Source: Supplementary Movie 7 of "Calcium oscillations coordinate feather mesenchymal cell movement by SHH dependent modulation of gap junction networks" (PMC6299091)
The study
The authors use embryonic chicken dorsal skin to study ion channels, calcium signals and mesenchymal cell movement during feather bud elongation. They image calcium in whole skin pieces and in cells taken out of the skin.

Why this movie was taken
It looks at single cells outside the tissue. Mesenchymal cells were dissociated from stage H&H 35 skin, cultured on coated glass and loaded with the calcium dye Fura-2 AM. They were stimulated with 100 mM KCl, which depolarizes the membrane; when it was applied in this movie is not stated. Single panel, pseudocolour: colour codes the ratio of Fura-2 fluorescence at 350 and 380 nm excitation, a readout of cytoplasmic calcium (higher ratio, more calcium). The colour scale is not in the frames; blue is probably low and green to red higher. Imaged at room temperature, 63x objective, 1 frame per second. The printed clock runs 00:00 to 18:18, read as min:s. Scale bar probably 25 µm, as in the matching figure.

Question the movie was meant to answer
What happens to cytoplasmic calcium in individual mesenchymal cells over the recording, when KCl is applied?

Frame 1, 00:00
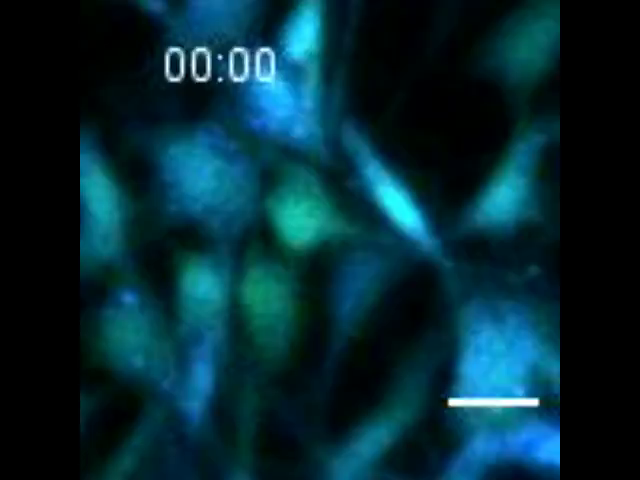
These are dermal mesenchymal cells from embryonic chicken skin, now spread on glass as spindles and broader polygonal cells, several lying close enough to touch. Cells of this kind generally hold resting cytoplasmic calcium near 100 nM: pumps and exchangers send it out across the plasma membrane or into the endoplasmic reticulum, against a steep inward gradient. Potassium leaving through open channels keeps the membrane negative inside. Raising external potassium to 100 mM nearly abolishes that gradient and depolarizes the cell, so the experiment asks whether these non-neuronal cells carry voltage-gated calcium channels that turn depolarization into calcium entry, perhaps amplified by store release. Isolating them also removes the epithelium and tissue architecture, so a response would show competence in the mesenchyme itself.

At the start most cells sit at what is probably a low Fura-2 ratio, consistent with rest, and none shows the high end of the scale. The cells are not uniform: a compact cell near the centre and its neighbour just below have a higher ratio than the broad cells around them. They may rest at a higher set point or be caught in a spontaneous transient; one frame cannot say. The thin spindle cell is bright but not higher in ratio, which more likely reflects dye content or thickness than calcium.

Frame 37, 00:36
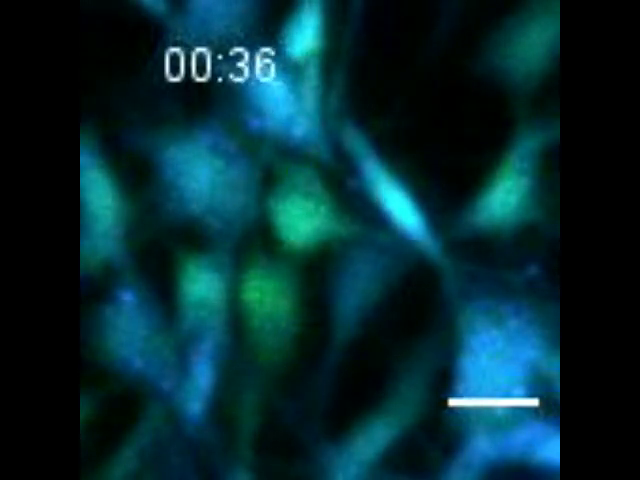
Most cells are letting calcium rise slowly and together, well before any stimulus mark. The cell just below the central compact cell and the tapered cell beyond the spindle gain the most Fura-2 ratio, steadily across these 36 seconds. The central cell, the cell left of the lower neighbour, the left-edge cell and several others climb more gently. Entry or store release must slightly exceed removal in all of them. The spindle and the broad cell near the scale bar stay level, and a cell at the lower left falls, so its pumps are probably clearing calcium faster than it enters.

Bath KCl would depolarize every cell within seconds, and cells with enough voltage-gated channels should then rise steeply. A gradual climb over tens of seconds fits a slower influence better, perhaps the start of illumination or solution flow, or low-level store release. The opposite trend at the lower left means that a uniform baseline shift cannot explain everything. The central cell's own climb argues against a fixed high set point there.

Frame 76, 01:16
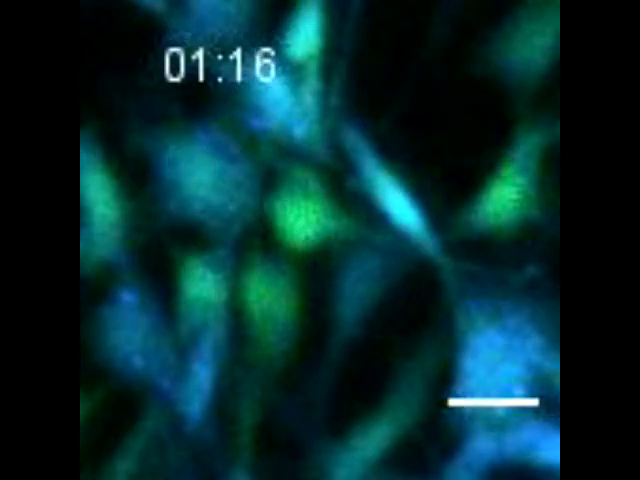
Calcium keeps rising slowly across most of the cells, on broadly the same schedule. The compact central cell and the tapered cell gain Fura-2 ratio steadily through the interval, the tapered cell by the larger amount. The cell left of the lower neighbour, the left-edge cell, the cell at the lower edge and the far-corner cell climb with them. The lower neighbour is the first to level off, near its maximum at about 01:06. The central cell's climb further weakens the idea that it simply rests at a fixed, raised set point.

Entry or store release must be slightly outpacing removal in these cells, perhaps through low-level IP3 receptor or store-operated channel activity; the ratio cannot tell these apart. Similar timing in cells that do not all touch could reflect a shared, slow influence rather than separate spontaneous events. The spindle, the broad cell near the scale bar and the lower-left cell stay level, so the influence does not act equally on all. A rise spread over more than a minute does not look like a fast KCl depolarization.

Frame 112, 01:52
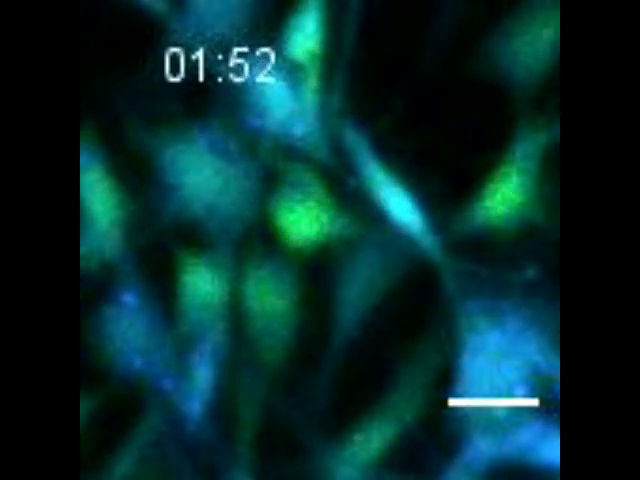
Most of the rising cells are approaching their highest calcium, so removal is probably catching up with entry. The central cell, the tapered cell, the left-edge cell and the far-corner cell still gain Fura-2 ratio, but several flatten by about 01:45 to 01:52. A calcium rise lasting nearly two minutes is not a single brief store-release event. A small sustained influx or repeated release is more likely, and room temperature may be slowing the pumps.

The lower neighbour has already passed its maximum and eases slightly, while the elongated cell at the lower edge climbs clearly. The dim cell below the spindle, low until now, also begins a steadier rise. Touching cells therefore share a general trend but not an exact phase, and no sharp front passes between them. The spindle and the broad cell near the scale bar remain low, so effective KCl depolarization still seems unlikely, though a weak, slow response remains possible.

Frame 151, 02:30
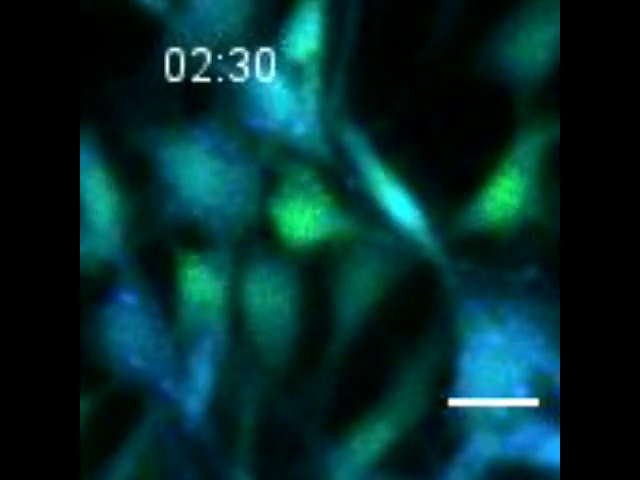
The early-rising cells pass their calcium maximum within about 20 seconds of one another, then begin to part. The central, tapered, left-edge, lower-edge and broad left cells peak at about 01:52 to 02:04. The lower neighbour, which peaked first, loses Fura-2 ratio most clearly from about 01:58 to 02:16, and the left-edge, lower-edge and far-corner cells ease too. Removal by plasma-membrane pumps, exchangers and SERCA now probably exceeds entry and leak in them. The lower neighbour's rise therefore looks like a slow transient rather than a lasting shift.

The tapered cell and the compact central cell stay close to their peaks, and the cell left of the lower neighbour keeps its gain, so supply still roughly matches removal there. The dim cell below the spindle goes the other way and climbs throughout, and the spindle starts to edge up. Such opposite trends show that a shared baseline shift is not enough. The common peak suggests a shared slow influence, with each cell setting how long it lasts; nothing here is fast enough for KCl depolarization.

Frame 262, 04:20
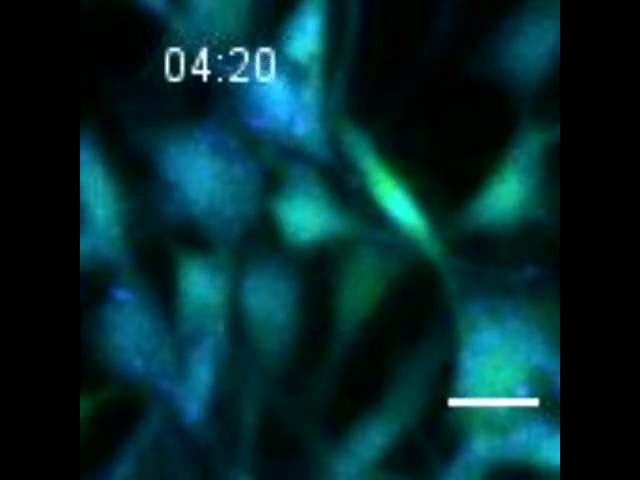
Calcium activity is passing to a different group: the early responders are clearing their calcium while a cluster around the spindle and the broad cell near the scale bar rises. The compact central cell holds its Fura-2 ratio until about 02:48, then declines, and the tapered cell falls gradually, mostly by 03:44. Their rises now look like slow transients of a few minutes. Pumps and exchangers have probably caught up as entry or store release wanes.

In the second group the dim cell below the spindle leads and reaches its maximum between about 03:08 and 03:48. The spindle climbs mainly from 02:30 to 03:26, and the broad cell near the scale bar and the cell below it are still rising at 04:20. These neighbouring cells rise one after another over about a minute. That order could reflect a slow signal spreading among them, through gap junctions or a released messenger, but independent timing could produce it too. Falling and rising cells side by side rule out a uniform baseline drift as the whole explanation. A KCl response is still not evident.

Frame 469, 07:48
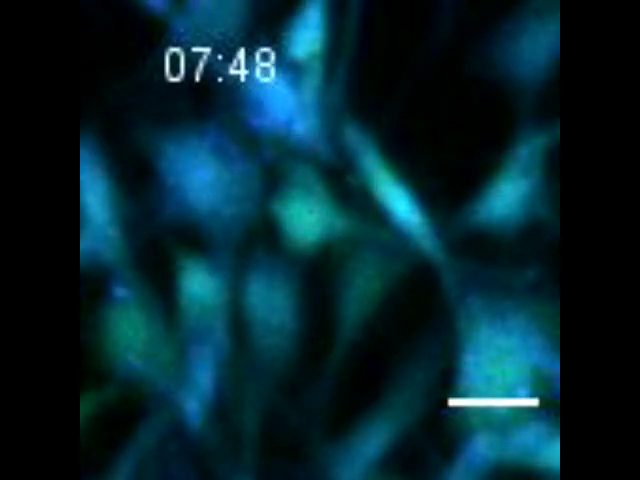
A single cell makes a brief calcium transient at the start of this interval, while the spindle and the broad cell near the scale bar begin to clear theirs. The cell beneath the upper edge rises within a few seconds between 04:20 and about 04:28, roughly half as far above its starting ratio as a strong response would be expected to go, and is nearly back within half a minute. This is far quicker than the preceding slow rises, and no other attached cell follows it, so a local store release or a spontaneous opening of membrane channels is likely.

The spindle's Fura-2 ratio falls mostly between 04:20 and about 06:14, then levels off. The broad cell peaks at about 04:40 and eases gradually from then on. The lower-left cell climbs between about 04:30 and 05:36, holds, and rises a little again after 07:10, so its entry or store release slightly exceeds pumping. The compact central cell has stopped declining and stays moderately raised. The other cells drift lower, possibly with some baseline drift. Slow and brief activity has now both occurred without a shared fast surge, which makes an effective KCl stimulus so far unlikely.

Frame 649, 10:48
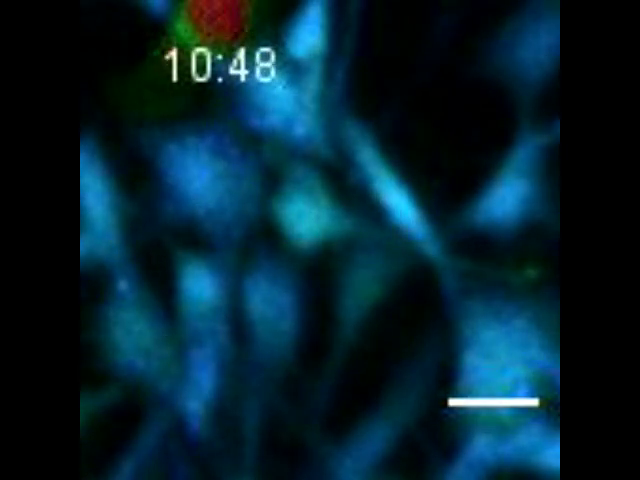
KCl is marked as applied for the first time, from 08:20 to 08:28, and a subset of cells raises calcium within two seconds, as expected if depolarization opens voltage-gated calcium channels. The lower-left cell jumps to a high Fura-2 ratio, and the process below it, the cell beneath the upper edge and the far-corner cell rise with it; the broad left cell and the lower neighbour gain modestly. The cell beneath the upper edge loses half its rise in about 8 seconds and the lower-left cell in about 14. Other cells do the opposite: the dim cell below the spindle falls at once, and the broad cell near the scale bar and the central cell reach a low by about 08:34 to 08:40. They then recover, the dim and broad cells within about half a minute and the central cell more slowly. Depolarization probably weakens the drive for calcium leak where voltage-gated channels are few.

From about 10:36 to 10:44 the dim cell already sitting at the upper edge climbs in place to a very high ratio, before any second KCl mark. The cell beneath it rises slightly at 10:40, which could be a weak signal or stray light. The edge cell keeps its outline and dye, so calcium overload or massive store release fits better than a loose cell arriving.

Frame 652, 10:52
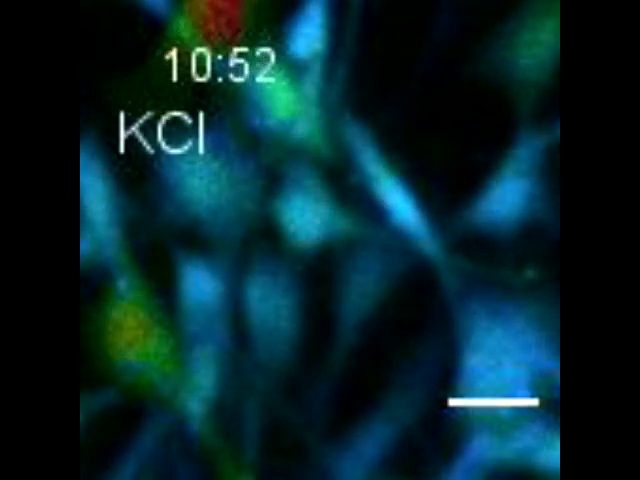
KCl is marked as applied a second time, and the subset of cells that answered at 08:20 raises its calcium at once again, as expected if depolarization opens voltage-gated calcium channels and calcium runs down its steep inward gradient. Between 10:48 and 10:50 the lower-left cell jumps to a high Fura-2 ratio, along with a process below it. The cell beneath the upper edge and the one in the far corner rise too; the broad cell left of the central cell and the lower neighbour gain only modestly. The lower-left and far-corner cells climb a little further by 10:52 while the others roughly hold, so influx is probably already nearly balanced by removal or channel inactivation.

This near-synchrony among separated cells differs sharply from the earlier slow transients and supports a shared stimulus, though store release may add to entry, and flow or osmotic stress from the addition is not excluded. The central, spindle and tapered cells barely respond despite their earlier transients, so slow activity does not predict sensitivity; they may carry fewer available channels. The very high ratio of the upper-edge cell preceded the label, so it is not evidence of a KCl response.

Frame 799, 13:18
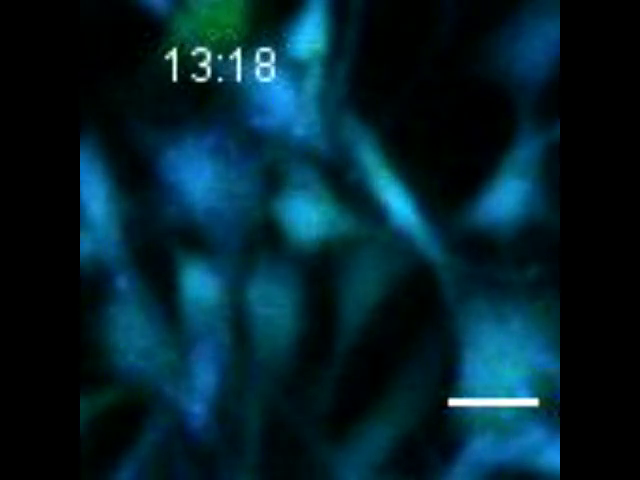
The KCl-responsive cells clear their calcium quickly, so each response is a brief transient. The cell beneath the upper edge loses half its rise in about 6 seconds and the lower-left cell in about 14; by 11:16 little excess remains in either. Removal by pumps and exchangers now exceeds entry. The mark lasts only about ten seconds, which suggests a short pulse followed by washout, but channels may also inactivate: in chicken chondrogenic mesenchyme, calcium falls steadily even while KCl remains (PMC3221679).

The weakly responsive cells drop below their earlier level, as they did after 08:20, but stay low longer. The dim cell below the spindle and the broad cell near the scale bar recover from about 11:16 to 11:30. The central cell, the lower neighbour and its neighbour on the left stay low until about 11:50 and regain roughly their earlier ratio by 12:54. This looks like recovery from a KCl-linked fall, perhaps with slower washout this time, rather than a new spontaneous transient. The upper-edge cell stays very high until about 11:40 and loses most of its excess by 12:28. It keeps its outline and dye, so it is slowly removing a calcium overload, with timing of its own.

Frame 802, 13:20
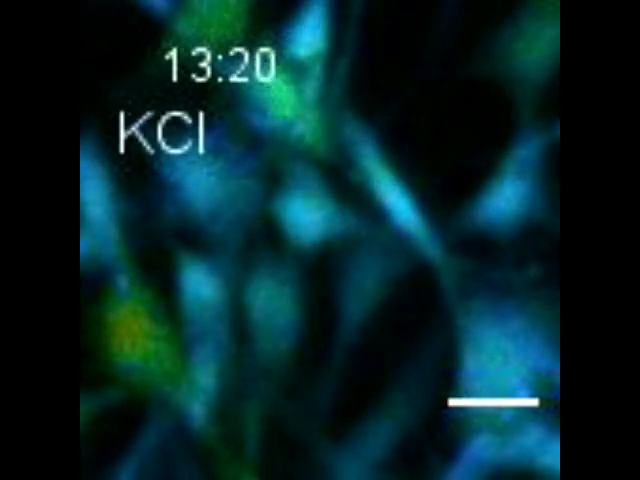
KCl is marked as applied a third time, and the same subset of mesenchymal cells raises its calcium again, so the response is a repeatable property of those cells. Between 13:18 and 13:20 the lower-left cell jumps to a high Fura-2 ratio, highest in its thick central region. The process below it, the cell beneath the upper edge and the far-corner cell rise with it; the broad cell left of the central cell and the lower neighbour gain modestly.

Voltage-gated channels need a negative membrane potential to recover from inactivation. This renewed response therefore favours washout and repolarization between applications over KCl remaining throughout, in keeping with marks that last only about ten seconds. The central, spindle and tapered cells again barely respond, even though they had just regained their calcium, which fits stable differences in channel availability. Each addition could also bring the same flow or osmotic stress, so repetition alone cannot prove voltage-gated entry.

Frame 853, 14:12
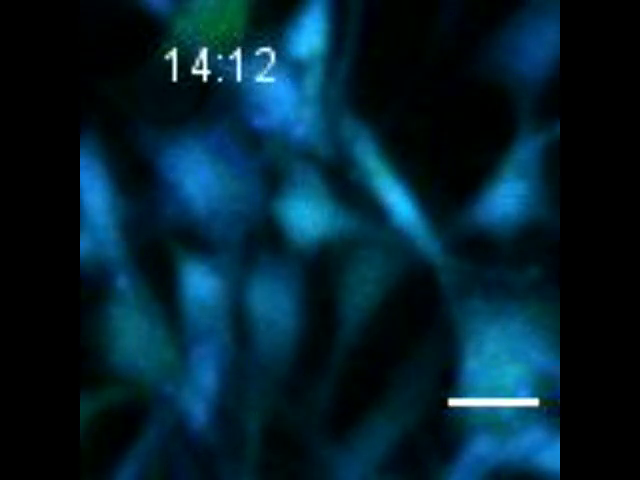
The KCl-responsive cells clear their calcium again, each at its own rate. The cell beneath the upper edge loses half its Fura-2 rise in about 6 seconds and most of it by 13:30. The far-corner and lower-left cells take about 12 to 14 seconds to lose half, and the lower-left cell keeps only a small remainder at 14:12. These differences probably reflect how fast channels inactivate, how much calcium entered and how strong the pumps are. The upper-edge cell stays raised, though slightly lower.

The weakly responsive cells behave differently: the central cell, the dim cell below the spindle and the broad cell near the scale bar fall to a low by 13:34 to 13:38, then climb from about 13:46 to 14:12. A similar fall and recovery followed both earlier applications. In cells with few voltage-gated channels, depolarization would weaken the drive for calcium entry through leak or store-operated channels, and repolarization would restore it; store-operated entry does grow with hyperpolarization in photoreceptors (PMC2725299). A baseline shift may add to the fall, but its repeated link to KCl makes spontaneous activity an unlikely cause.

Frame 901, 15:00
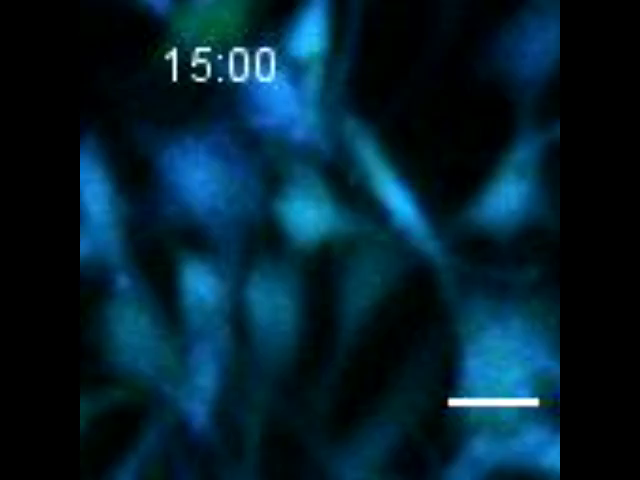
The cells are settling after the third KCl response, and the weakly responsive cells are starting to part ways. The lower-left cell loses its small remaining excess, so pumps and exchangers have nearly cleared the calcium that entered, within about 100 seconds of the stimulus mark. The cell beneath the upper edge and the far-corner cell stay low, with no rebound.

Among the weakly responsive cells, the central cell holds its moderately raised Fura-2 ratio. The broad cell near the scale bar eases gradually, more clearly toward 15:00, and the dim cell below the spindle slips slightly, while the lower neighbour gains a little. If repolarization did restore calcium entry in all of them, each cell must then set its own balance of leak, store release and pumping. These diverging paths also fit renewed spontaneous activity, and a shared baseline shift cannot explain them alone. The upper-edge cell continues to lose ratio slowly from its overload, over minutes rather than the seconds the responsive cells need.

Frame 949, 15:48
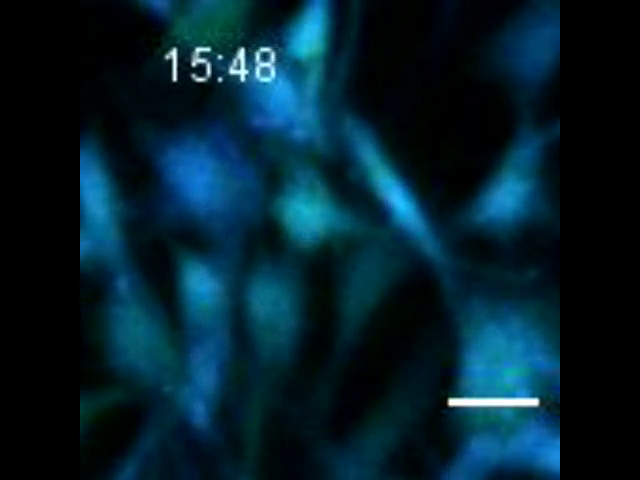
The cells regain calcium slowly and then hold it, completing the recovery that followed the third KCl mark. The central cell gains a little Fura-2 ratio gradually, and the broad cell near the scale bar stops easing and edges back up. The lower neighbour, the dim cell below the spindle and the left-edge and lower-edge cells drift upward too. Calcium entry or store release probably slightly exceeds pumping in these cells. Because the central and broad cells only return to about the level they had before that application, a restored resting leak explains this more simply than new spontaneous transients, though a small shared baseline shift could contribute.

The cell beneath the upper edge and the far-corner cell stay low, and the lower-left cell shows no new surge, so a strong KCl response does not by itself lead to delayed calcium entry. The upper-edge cell loses ratio as well as brightness, so slow calcium clearance continues there, perhaps with some dye loss.

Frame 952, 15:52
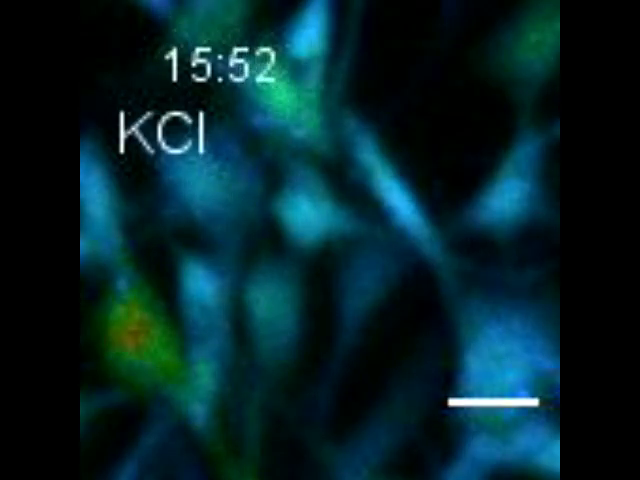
The same subset of mesenchymal cells answers a fourth marked KCl application, so their channels and calcium gradient have recovered again in the two and a half minutes since the third. Between 15:48 and 15:50 the lower-left cell jumps to a high Fura-2 ratio, highest in its thick centre. The process below it, the cell beneath the upper edge and the far-corner cell rise too, the broad cell left of the central cell gains modestly, and most hold at 15:52. Onset within about two seconds fits depolarization-driven entry, with mechanical or osmotic effects of the addition still possible.

The dim cell below the spindle instead falls progressively from 15:48 to 15:52, and the broad cell near the scale bar turns down by 15:52, while the central cell and the spindle barely change. An immediate fall strengthens the idea that depolarization reduces the drive for calcium entry where voltage-gated channels are scarce. In the study's companion recording, KCl given with the channel blocker nitrendipine produces no rise and calcium falls, as this idea predicts. A baseline shift could contribute, but cannot explain the simultaneous rises elsewhere.

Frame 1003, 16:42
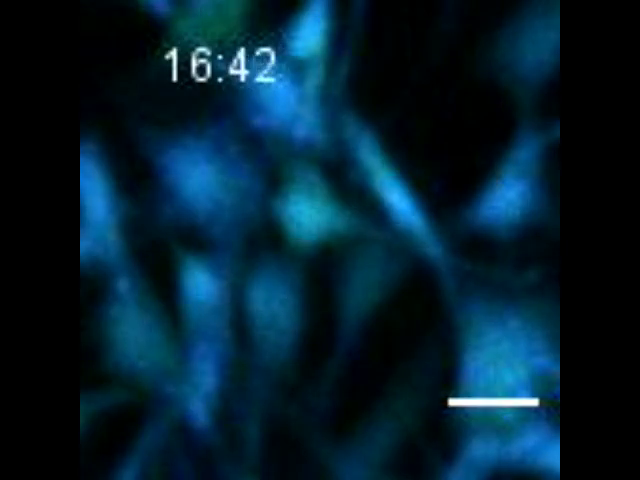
The KCl-responsive cells clear their calcium on almost the same schedule as after the earlier applications. The cell beneath the upper edge loses most of its raised Fura-2 ratio by 16:00, while the lower-left cell is still high then, drops further by 16:08 and is back at its pre-stimulus level by 16:42. Such reproducible timing suggests a stable mix of channel inactivation and pump strength in each cell, or a similarly timed KCl washout.

The weakly responsive cells also repeat their sequence. The central cell, the dim cell below the spindle and the broad cell near the scale bar reach their lowest ratio around 16:02 to 16:08, then climb from about 16:16 onward, the central cell almost to its level at 15:52. A fourth fall and recovery, locked to KCl, makes independent spontaneous activity unlikely. Repolarization restoring the drive for calcium entry fits well, with store-operated channels one possible route. A baseline shift cannot explain their rise while the strong responders stay low or fall.

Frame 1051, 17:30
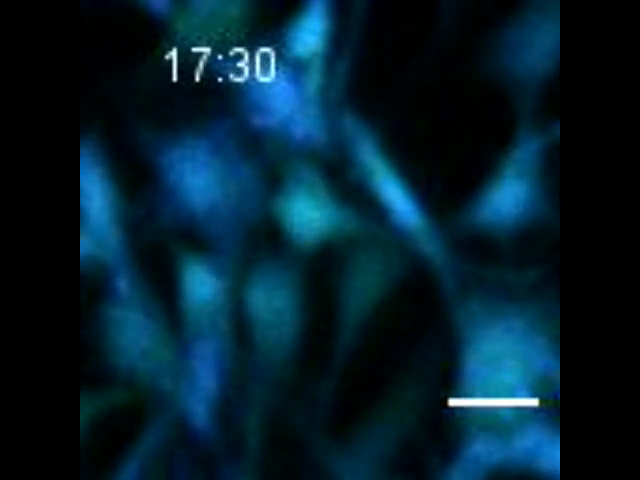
The far-corner cell makes a brief calcium transient of its own, more than a minute after the fourth KCl mark. Its Fura-2 ratio creeps up from about 16:52, jumps between 17:04 and 17:08 to roughly half the height of its KCl response, and is almost back by 17:22. No other cell follows. A KCl-sensitive cell can therefore also fire without a marked stimulus, perhaps by a spontaneous depolarization or a store release.

The other cells have largely settled. The central cell holds its raised ratio, as it did at the same stage after the third application, the lower neighbour edges up slightly and the broad cell near the scale bar shows little net change. A small sustained influx, perhaps leak or store-operated entry, probably offsets pumping; the ratio cannot identify the route. The cell beneath the upper edge stays low and the lower-left cell shows no new surge. The upper-edge cell drifts further down, now much closer to its attached neighbours. The split between strong and weak KCl responders therefore remains cell-specific.

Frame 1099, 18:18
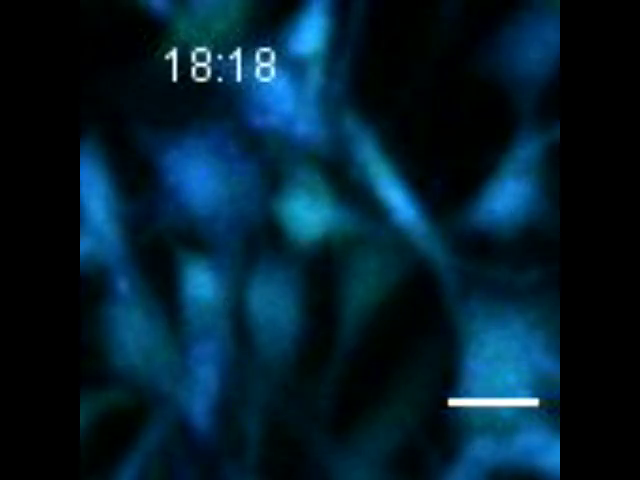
The cells end the recording close to rest, with removal slightly ahead of entry in most of them. The central cell's Fura-2 ratio eases a little, mostly after about 17:54, though it stays among the higher attached cells together with the dim cell below the spindle; the lower neighbour slips more and the broad cell near the scale bar a little. Store-operated entry or leak is probably coming back into line with pumping. Because the broad cell left of the central cell also drifts slightly lower, a small baseline shift may contribute. The upper-edge cell has returned most of the way to its starting ratio, so it survived its overload at least as a dye-retaining cell.

The strong responders stay low, and no new surge appears. Across the movie, four marked KCl applications drew fast, brief calcium rises from the same subset of cells, which supports depolarization-driven entry as a cell-specific property that persists outside the tissue. This movie alone, without a blocker, calcium-free medium or a control addition, cannot identify the channel or exclude mechanical or osmotic effects.

